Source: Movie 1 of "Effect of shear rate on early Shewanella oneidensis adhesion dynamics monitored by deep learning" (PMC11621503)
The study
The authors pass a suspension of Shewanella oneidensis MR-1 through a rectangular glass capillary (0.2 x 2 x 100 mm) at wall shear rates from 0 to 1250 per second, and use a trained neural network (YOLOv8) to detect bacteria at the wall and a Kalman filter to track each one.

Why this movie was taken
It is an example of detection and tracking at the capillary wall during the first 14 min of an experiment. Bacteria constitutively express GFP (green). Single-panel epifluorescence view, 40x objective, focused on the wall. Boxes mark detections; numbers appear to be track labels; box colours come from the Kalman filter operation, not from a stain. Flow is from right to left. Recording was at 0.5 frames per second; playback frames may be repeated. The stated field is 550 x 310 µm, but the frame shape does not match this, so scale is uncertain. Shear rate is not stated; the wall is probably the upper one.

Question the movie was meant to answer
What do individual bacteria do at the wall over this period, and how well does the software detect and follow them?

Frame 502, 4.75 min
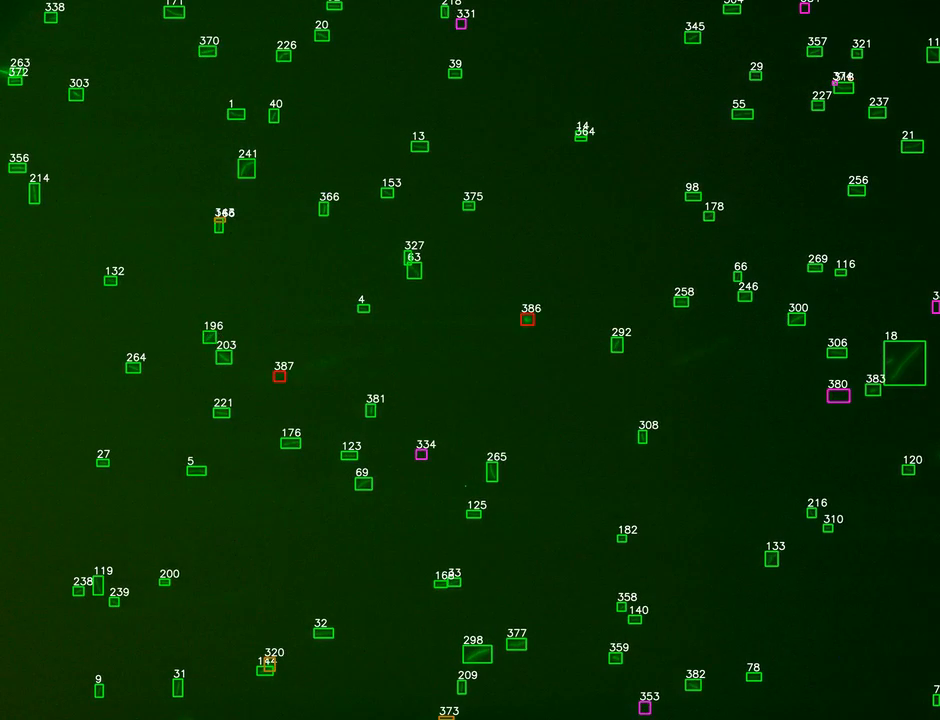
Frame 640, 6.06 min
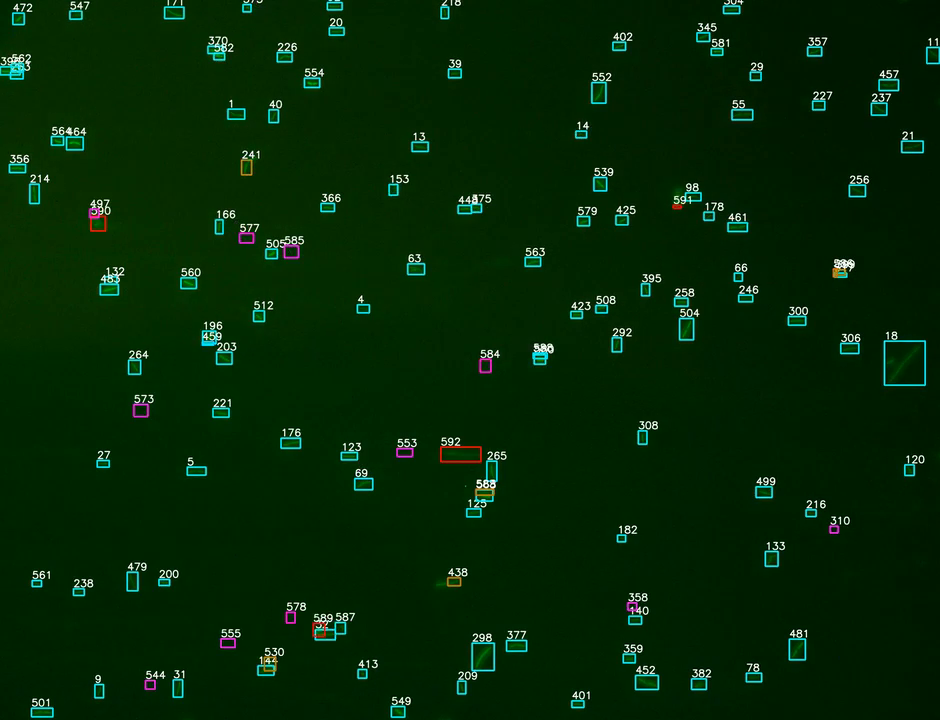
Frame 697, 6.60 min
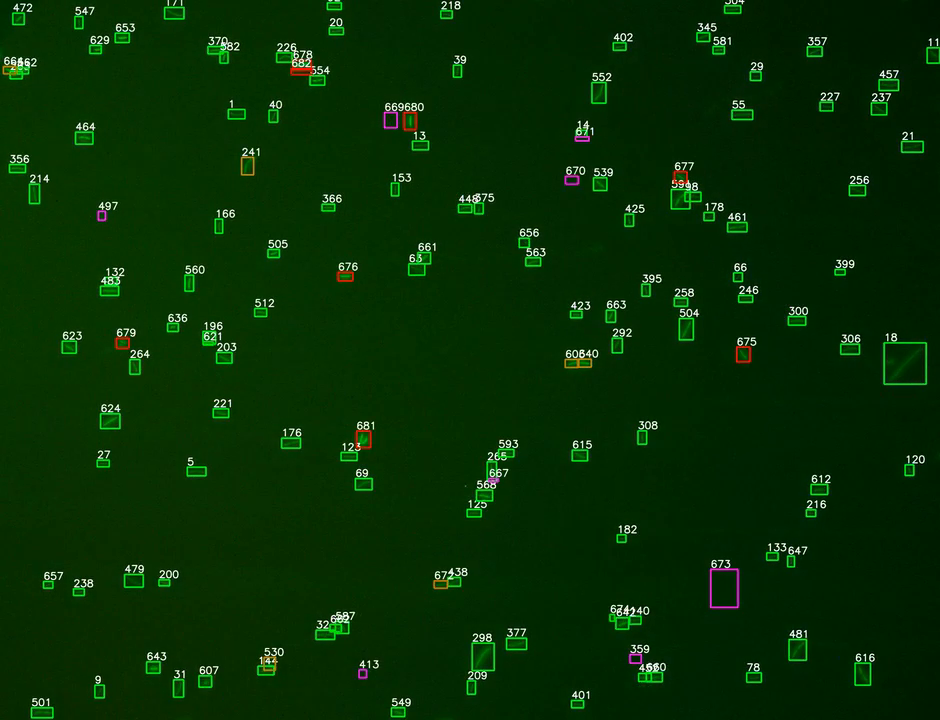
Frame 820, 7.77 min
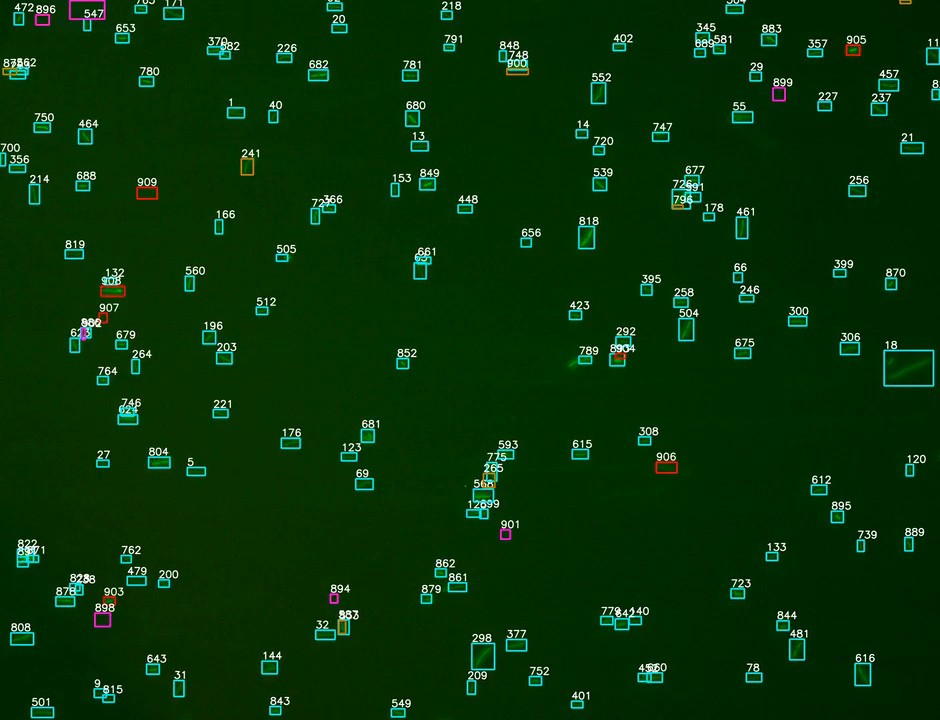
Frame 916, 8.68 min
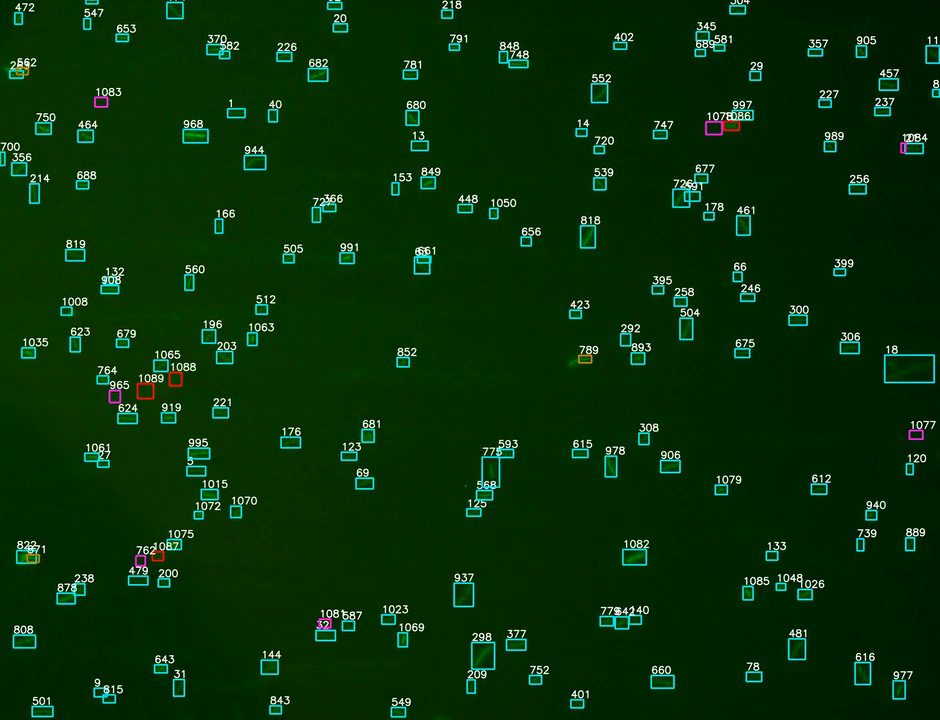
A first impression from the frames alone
One cell may advance in similar-sized hops under five labels, then stop beside a held cell. In the close-ups, five labels succeed one another along one line parallel to the flow axis. 494 is present at 5.60 min, 561 at 5.99-6.39, 657 at 6.60-6.79, 731 at 7.20 and 828 at 7.60-8.00. Each lies roughly one box width, sometimes a little more, further toward the stated upstream side. The last stops against stationary cell 238. I did not join these labels while watching. Inference: this is one cell that repeatedly releases and is recaught, or is pulled in steps, and that stalls beside a neighbour. The software counts it as five cells, so label turnover can hide real surface transport. Successive unrelated arrivals could mimic it.

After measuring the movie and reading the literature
Wall bacterium hops, probably downstream, under five labels
One bacterium on the glass appears to jump four times in the same direction, resting about half a minute each time and getting a new track number at each jump; other cells in the movie shift the same way, which suggests, without proving it, that flow drags weakly held cells along.

First, what cannot be tested. There is no second movie, no frame shows the cell between sites, and the cell is 2-4 px wide. Identity, mechanism and flow direction are therefore inferred. Two of my tests for direction gave nothing, and both the movie caption and Fig. S3 state the opposite of the direction I favour.

What is seen: near the left edge, labels 494, 561, 657, 731 and 828 rest in turn at x = 26, 37, 48, 63 and 72 px, nearly on one line, for about 24-44 s each. In 4 of 4 changes the new box is born within one kept frame of the old one being lost. Neighbours 238 and 200 do not shift, and other creeping cells are followed smoothly, so neither drift nor the display makes the steps.

Is it chance? A birth lies 5-25 px from a simultaneous loss 331 times in 2,038 births, against 90 +/- 15 after time-shifting. The excess is mainly rightward: 218, about 22 expected. Many of these are brief detections: only 19 pairs join two stably held positions, 17 of them rightward. The four-link chain occurs once, and in 0 of 8 controls. I take it as one cell at 0.88.

Direction: the first reader followed the caption and called the hops upstream. Three things speak for downstream. The one long filament keeps its left end in place while its right end swings towards the flow axis and extends right. Of track segments shifting more than 8 px, 53 of 53 go right. Near-wall flow should outrun a swimmer at the likely shear rates, though counts suggest 125/s and label totals suggest 625/s. The image may have been mirrored; I hold this at 0.8.

'Similar-sized hops' holds for this cell only. A stop caused by cell 238 is untested: 828 is lost after about 44 s with its box overlapping that of 238.

I found nothing on this in the text read, the eight figures or the supplement passages. Fig. 5 checks counts per image, which label switching would not disturb. Switching would shorten residence times, but by how much is not measured. The nearest paper I opened describes tethers that re-attach on a nanoscopic scale; rolling adhesion under shear is a known kind. What remains new is one clear micrometre-scale chain in Shewanella, a tracking caveat and a doubt about the stated flow direction.

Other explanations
1. Successive unrelated arrivals: about 0.1. For: cells are 2-4 px and this is the best of many possible chains. Against: 4 of 4 simultaneous hand-overs on one line; 0 such chains in 8 controls.
2. One cell advancing upstream, caption correct: about 0.13. For: caption, Fig. S3, two null direction tests. Against: filament, one-sided movement of all clear movers, near-wall flow likely faster than swimming. Pili were not tested.
3. Detector jumping along a smoothly creeping cell: about 0.02. Against: other creepers are followed smoothly.
4. Stage drift: excluded; 238 and 200 stay fixed.
5. Stop caused by cell 238: cannot tell, one case.
6. Characteristic step or period: not supported beyond this cell; hop lengths are broad.

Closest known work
Nearest opened: PMC5491521 (passages), Sjollema 2017: adhering bacteria held by tethers that detach and re-attach. Same idea of serial bond turnover; differs in that displacement is nanoscopic, flow was stopped and the whole cell does not leave.
PMC8282333 (opened, passages): Vibrio cholerae landing, moving and pausing through MSHA pili; differs in being swimming-driven and over seconds.
PMC5974025 (opened, keyword passages): Acinetobacter in flow cells; no hopping passage found. It cites Thomas 2004, 'stick-and-roll' adhesion of E. coli under shear, the closest kind I know of, which I did not open (a lead only).
PMC11621503 (opened): source.
PMC12024867 and PMC6787227 (search openings only): pili-driven upstream migration in Thermus; model of twitching in flow.
Left as new: one visible um-scale chain in Shewanella on glass, and the one-way label hand-overs in this movie.

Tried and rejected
Against or neutral to my reading: streak asymmetry at arrivals and departures gave no usable direction; right box edge no more variable than left, 118 of 250, p = 0.41, and top edge more variable than bottom, 150 of 250, p = 0.002, unexplained; label total argues against 125/s; stable-to-stable hops are few, 19 among 429 births. A first filament ridge measurement failed because it picked up box lines; it was redone inside the box, where frames 400-715 still show noisy values. Preferred hop length: none. Zero-distance bin (1088) of the loss-to-birth map is one-frame flashes, not used.

